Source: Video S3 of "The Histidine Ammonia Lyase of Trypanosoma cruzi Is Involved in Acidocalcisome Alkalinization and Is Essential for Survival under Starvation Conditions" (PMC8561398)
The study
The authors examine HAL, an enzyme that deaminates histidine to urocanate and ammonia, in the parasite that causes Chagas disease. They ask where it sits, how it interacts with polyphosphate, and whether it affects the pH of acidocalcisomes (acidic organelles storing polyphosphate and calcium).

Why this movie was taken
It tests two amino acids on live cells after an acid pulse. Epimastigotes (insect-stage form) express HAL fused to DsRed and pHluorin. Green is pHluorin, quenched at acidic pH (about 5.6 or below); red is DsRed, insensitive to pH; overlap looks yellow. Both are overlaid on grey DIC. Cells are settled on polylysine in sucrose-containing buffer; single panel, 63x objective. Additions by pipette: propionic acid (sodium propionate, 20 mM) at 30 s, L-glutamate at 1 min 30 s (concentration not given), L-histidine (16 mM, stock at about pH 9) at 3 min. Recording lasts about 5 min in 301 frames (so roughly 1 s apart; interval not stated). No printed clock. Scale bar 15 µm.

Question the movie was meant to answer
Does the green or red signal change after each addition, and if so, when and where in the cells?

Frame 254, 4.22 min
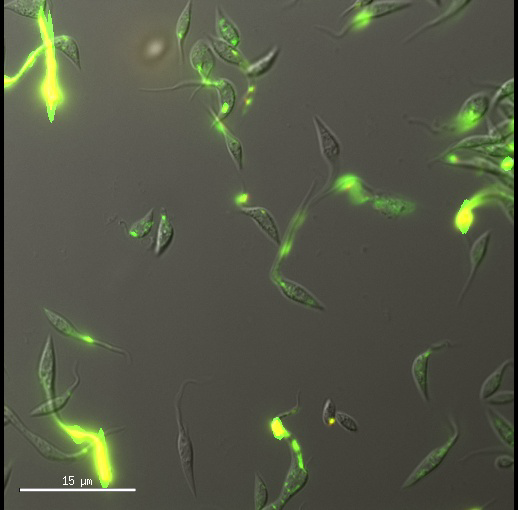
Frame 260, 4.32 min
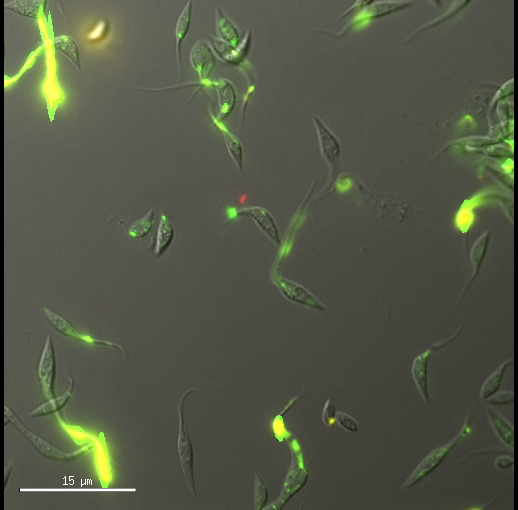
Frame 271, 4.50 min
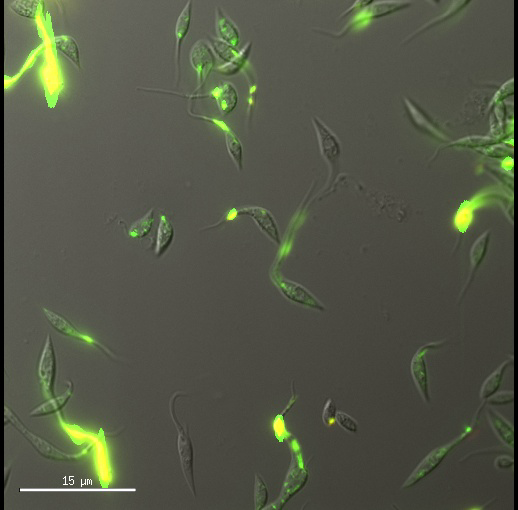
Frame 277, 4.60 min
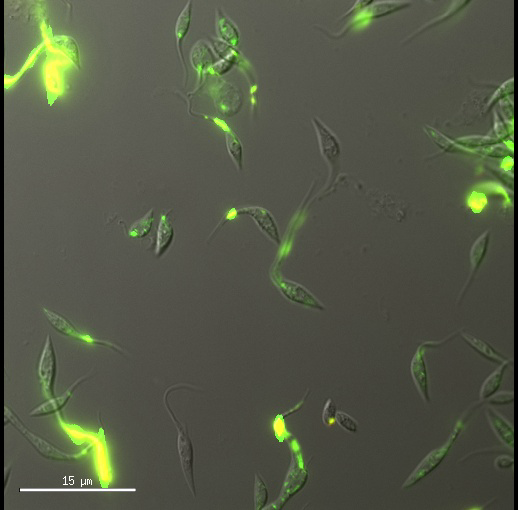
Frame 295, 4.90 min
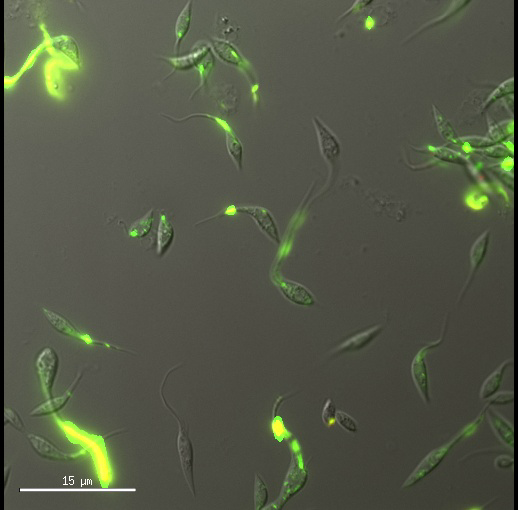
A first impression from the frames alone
Late rupture seems confined to parasites carrying visible HAL reporter, while near-unlabelled neighbours stay whole. Seen: about seven parasites break into granules between 4.22 and 5.00 min, and each had visible reporter in its body or its anterior extension. The almost unlabelled cell whose flagellum touches the ruptured looped cell stays intact to the end, as do several dim or unlabelled cells lower in the field, under the same bath. Labelling is not sufficient, since the compact-deposit cell, the rounded pair and the left-hand curved cell survive. Inference: rupture risk may rise with HAL level, because extra HAL would make ammonia and urocanate and load the cell osmotically, or because bright reporter sensitises cells to light. The sample is small and labelled cells were easier to notice. In a companion recording, propionate then histidine left cells intact, so HAL activity alone would not explain it.

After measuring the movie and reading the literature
Late parasite bursting is not label-exclusive
Seven of 30 scored parasites burst near the end of the movie and all seven carried the label, but only three or four cells lacked it, five equally bright cells survived, and in the companion burst movie unlabelled parasites burst too.

First, what is missing: no dead-HAL, tag-only, untransfected or unilluminated cells are in these files, so no cause can be tested, and the test of exclusivity that can be run, movie S4, came out against it.

The bursting is real. Seven of 30 scorable parasites collapse into granules between frames 254 and 298, two rounding up first, and all seven carry reporter. A texture measure agrees, dropping in ruptured cells and showing no loss in any of the 30 between frames 204 and 242.

That rupture is confined to labelled cells is not shown. Only three or four cells lack label, and none of them would burst by chance about one time in three. Five of the 12 brightest cells survive. In S4, three of four scored bodies without measurable reporter collapse, while the fourth shrinks into granular texture slowly. In S1, visible reporter cells stay whole for about 195 frames after their green rise. S2 has too few distinct frames after its last green rise to count.

A weaker statement is left. Ruptured cells have brighter bodies (AUC 0.84, p 0.008), and this holds after doubtful boxes are removed (0.89, p 0.009). Peak brightness does not hold (0.78, p 0.06; 0.68 among labelled cells), nor within the upper cluster. Six of seven ruptures lie in the upper half. In S4 labelled cells mostly burst a few frames earlier (p 0.039, approximate times), except the one with the brightest extension.

Timing offers another lead. Abrupt disturbances occur at frames 93, 150, 196 and 243, whereas the legend lists three additions; rupture starts about ten frames after the last. A fourth addition is plausible, since green rises in three of seven regions, but DsRed also rises, so focus changed too, and S1 has unlisted disturbances as well. Which disturbance is histidine cannot be fixed.

I read this as a general late lysis, probably alkaline or osmotic, with cell-to-cell variation; this mechanism is inferred. HAL dosage, position and light damage remain possible contributors. The source paper already reports bursting in S4 and suggests histidine toxicity or a tag effect, but the passages read do not mention bursting in S3, and Fig. 4 shows only S1 frames and a two-cell trace. The HAL knockout and ammonium-transporter papers do not supply the missing test in the passages read.

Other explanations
1. HAL dosage raises rupture risk (about 15%). For: 7 of 7 labelled, body-green AUC 0.84-0.89, S4 labelled cells mostly earlier. Against: 5 of 12 brightest S3 cells survive, S1 reporter cells survive, unlabelled S4 cells burst, the S4 cell with the brightest extension goes late, about frame 51. Reporter brightness is not total HAL; the western blot shows untagged HAL beside the fusion.
2. Position, cell contact or mixing front as main cause (about 15%). For: 6 of 7 ruptures in the upper half. Against: stratified association remains, though only one rupture is in the lower half.
3. Reporter phototoxicity (about 10%). For: bright cells favoured, onset late in illumination. Against: S1 reporter cells survive 301 frames, unlabelled S4 cells burst. Light dose differs between movies and is not documented; untested.
Chance alone can explain why no unlabelled S3 cell burst (P 0.32-0.44).

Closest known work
PMC8561398 (opened): nearest. Same cells, reports bursting under alkaline stress and raises HAL toxicity and tag effects. What is left: bursting in S3 after an acid pulse, and a weak, unproven tendency for brighter-bodied cells to burst.
PMC12203737 (opened, passages): HAL knockout epimastigotes; HAL optimum pH 8-10. No single-cell lysis in the passages read.
PMC5770540 (opened, passages): loss of an ammonium transporter increases swelling under hyposmotic stress; no histidine-triggered burst in the passages read.
PMC8282336 (abstract only): mechanosensitive channel and osmoregulation; background.

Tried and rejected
Duplicate-frame and drift artefacts. Low label cut-offs: not significant. Peak green as predictor: lost on glare removal and within the upper cluster. Position as the whole explanation: weakened, not excluded. S2 as a negative control: dropped, 106 distinct frames in total and few after frame 519. The count of four disturbances as proof of a fourth addition: dropped, because S1 also has extra ones. DIC correlation as a rupture test before frame 204: too variable. Left-edge debris in S1 near frame 255: drifts in, origin unknown. Hidden label in S4's lower-right cell: body and flagellum both visible and dark; right-edge cells only partly in view.

